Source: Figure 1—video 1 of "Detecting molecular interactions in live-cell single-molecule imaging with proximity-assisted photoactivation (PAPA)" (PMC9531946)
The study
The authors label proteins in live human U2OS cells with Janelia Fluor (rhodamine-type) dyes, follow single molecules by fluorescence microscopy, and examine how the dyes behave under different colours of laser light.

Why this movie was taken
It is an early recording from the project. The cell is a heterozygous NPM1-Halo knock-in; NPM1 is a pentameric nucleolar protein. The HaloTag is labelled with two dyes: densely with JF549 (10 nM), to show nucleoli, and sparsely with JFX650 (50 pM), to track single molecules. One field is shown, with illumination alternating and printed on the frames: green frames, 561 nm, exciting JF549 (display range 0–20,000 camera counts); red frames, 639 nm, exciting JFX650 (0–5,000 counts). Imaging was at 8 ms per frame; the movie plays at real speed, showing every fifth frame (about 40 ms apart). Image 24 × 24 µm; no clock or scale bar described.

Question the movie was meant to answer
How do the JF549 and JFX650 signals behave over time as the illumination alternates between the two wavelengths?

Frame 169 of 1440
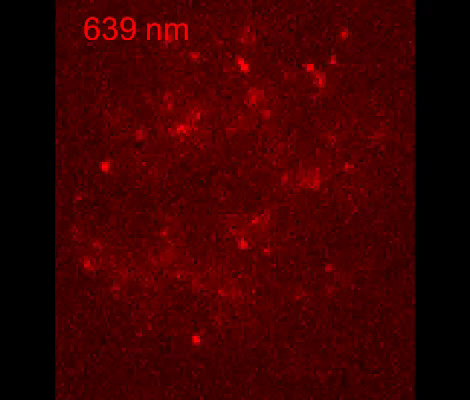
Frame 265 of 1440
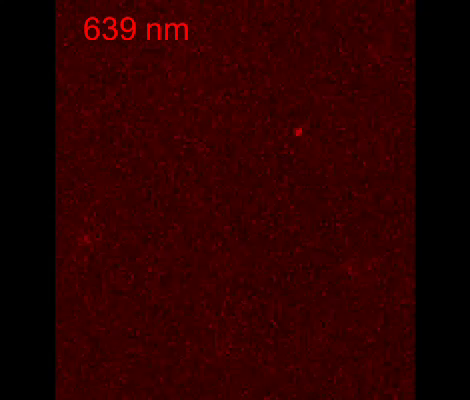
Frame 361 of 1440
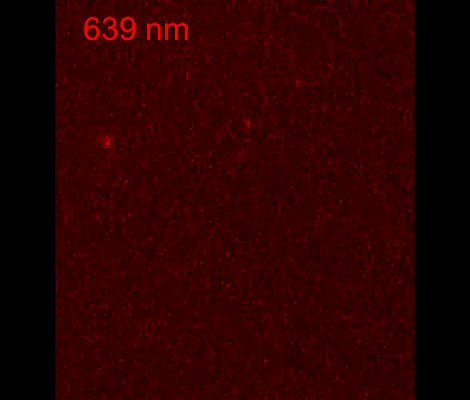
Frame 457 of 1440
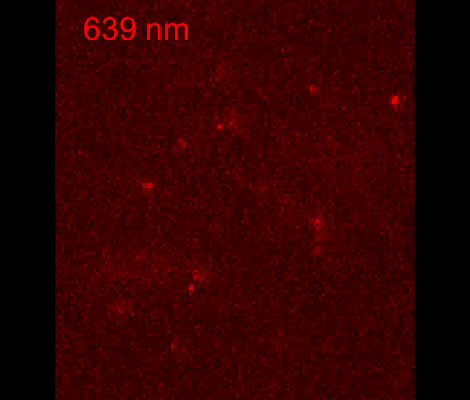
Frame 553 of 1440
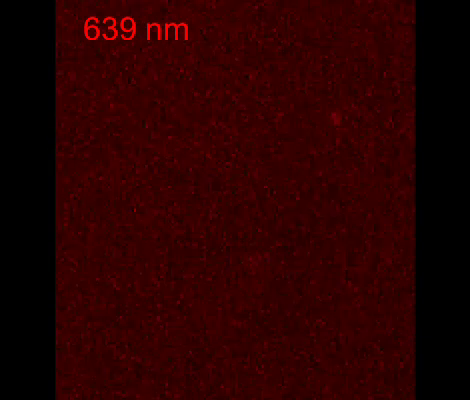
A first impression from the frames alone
Reactivation could need a JF549 dye close by, making it a molecular proximity signal. Seen: 561 nm excites dense JF549, and JFX650 then returns both over nucleoli and in nucleoplasm, more strongly over nucleoli in the larger returns. Known: NPM1 is a pentamer, so one particle can carry JF549 and JFX650 within nanometres. Inference: excited JF549 may sensitise reactivation of a neighbouring dark JFX650, so 561 nm would select JFX650 molecules with a JF549 partner. This cell cannot show it, because JF549 and NPM1 concentrations coincide. If true, it would report oligomers or interactions at single-molecule level, perhaps beyond the short range of FRET.

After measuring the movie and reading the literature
Green light revives dark dyes beside partners
Green light wakes far-red dye molecules that have gone dark when a green-absorbing dye sits close by, so the revival can report which proteins are together; this is real, but it is exactly the discovery that the source paper announces and names.

This movie alone cannot show why the dye returns: it is one cell with no JF549-free arm and no 405 nm comparison. What it shows is that it returns, and the source paper supplies the cause. The reader's idea, that green light revives dark JFX650 only beside an excited JF549, is the paper's own headline discovery.

In the pixels, 9 of 9 green blocks are followed by a return of JFX650 signal. The rise falls from 11 to about 1 display unit, against at most 0.52 inside later red blocks, so the last returns are modest. After the first such pulse there are 43 spots per frame against 3.5 late in the block. They fade in under a second and do not copy the green image.

Nucleoli return more strongly in 6 of 6 usable cases, but so they should, because they hold about twice as much JFX650. Only 2 of 6 returns clearly exceed that ratio; the largest does not. The reader's nucleolar observation is true but carries little evidence about mechanism.

Cause is tested elsewhere. JFX650 without JF549 shows no green return on NPM1 or on the fusion protein. On immobile histones, 16.4% of molecules return with JF549 and 2.9% without. Cutting the two tags apart removes most of the effect. In the rapamycin movie, green return rose from 3.4 to 13.4 while violet return fell from 41 to 24; the ratio separated all 29 panels, helped by that fall. The paper plots the same change with a solvent control. In a third movie green spots step up in 10 of 10 cycles. Reactivation persists over linkers where FRET is nearly gone.

The word 'select' is too strong. Free JF549 also revives JFX650 in proportion to concentration, and the authors call the method enrichment, not purification. Chance neighbours may contribute in dense nucleoli; how much is untested. The physical mechanism is also unsettled.

The paper says the effect was noticed in this very experiment, reasons from NPM1 being a pentamer, and names it proximity-assisted photoactivation. A later paper that I opened uses it on nuclear receptors. Nothing in the hypothesis is left as new.

One narrow question remains: do nucleolar returns exceed JFX650 abundance because neighbouring pentamers help? The test is the 561-to-405 nm return ratio inside and outside nucleoli of the same cells, with an oligomerisation-deficient NPM1. With 2 of 6 returns in favour, I give it 8%.

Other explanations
1. Direct 561 nm reactivation of dark JFX650. For: no JF549-free control in this movie. Against: checks. ~1% as main cause. 2. JF549 bleed-through or photoproduct. For: JF549 tail enters the far-red channel. Against: punctate returns decaying under 639 nm, JF549-alone controls. <1%. 3. Spontaneous recovery during the ~1 s without red light. For: 2.0-2.9% background recovery. Against: 16.4% with pulse plus JF549. A minority contribution; ~1% as main cause. 4. Chance-neighbour reactivation by JF549 outside the complex. This is still JF549-dependent proximity, so it sits inside the 96%, but it would stop the signal meaning partnership. For: checks, and 2 of 6 returns enriched beyond JFX650. Against: low pre-rapamycin and PT2A levels; 4 of 6 returns not clearly enriched. Main contributor inside nucleoli perhaps 15%. 5. Fresh molecules moving into focus. Against: JF549-free cells had the same opportunity. <1%. 6. Compression ghost. Against: correlation with last green frame at most 0.12. <1% for the return; it could bias faint nucleolar ratios.

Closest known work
PMC9531946 (opened in passages; source): same movie, dyes and claim, including range beyond FRET; it adds the controls. Nothing in the reader's hypothesis is left as new. PMC11723585 (opened in passages): PAPA on RAR-RXR, same 561/405 logic, different proteins; an interface mutant returns to the negative-control level. PMC12132478 and PMC13581189 (not opened, abstracts): PAPA for transcription factors. Bates et al. 2005 cyanine pairs at <=2 nm (not opened, as described by the source): same idea, shorter range, other dyes. PMC5838202 (not opened): NPM1 oligomers by chromatography.

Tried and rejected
Went against the reading or weakened it: the largest return shows no nucleolar enrichment over JFX650, nor do 3 others; the violet return fell after rapamycin; last returns are near twice the chance rise. Technical: the first script crashed on memory and only its switch list was used; the first spot threshold found similar spots in dark frames and was reset outside the cell; the 18-unit within-block rise belongs only to the saturated first block; late taus (0.36-2.2 s) and late nucleolar ratios (5.3, 10.8) were discarded as unstable. Fig 3 and 4 movies put green and violet in separate display colours, so absolute ratios are not comparable with the paper's.

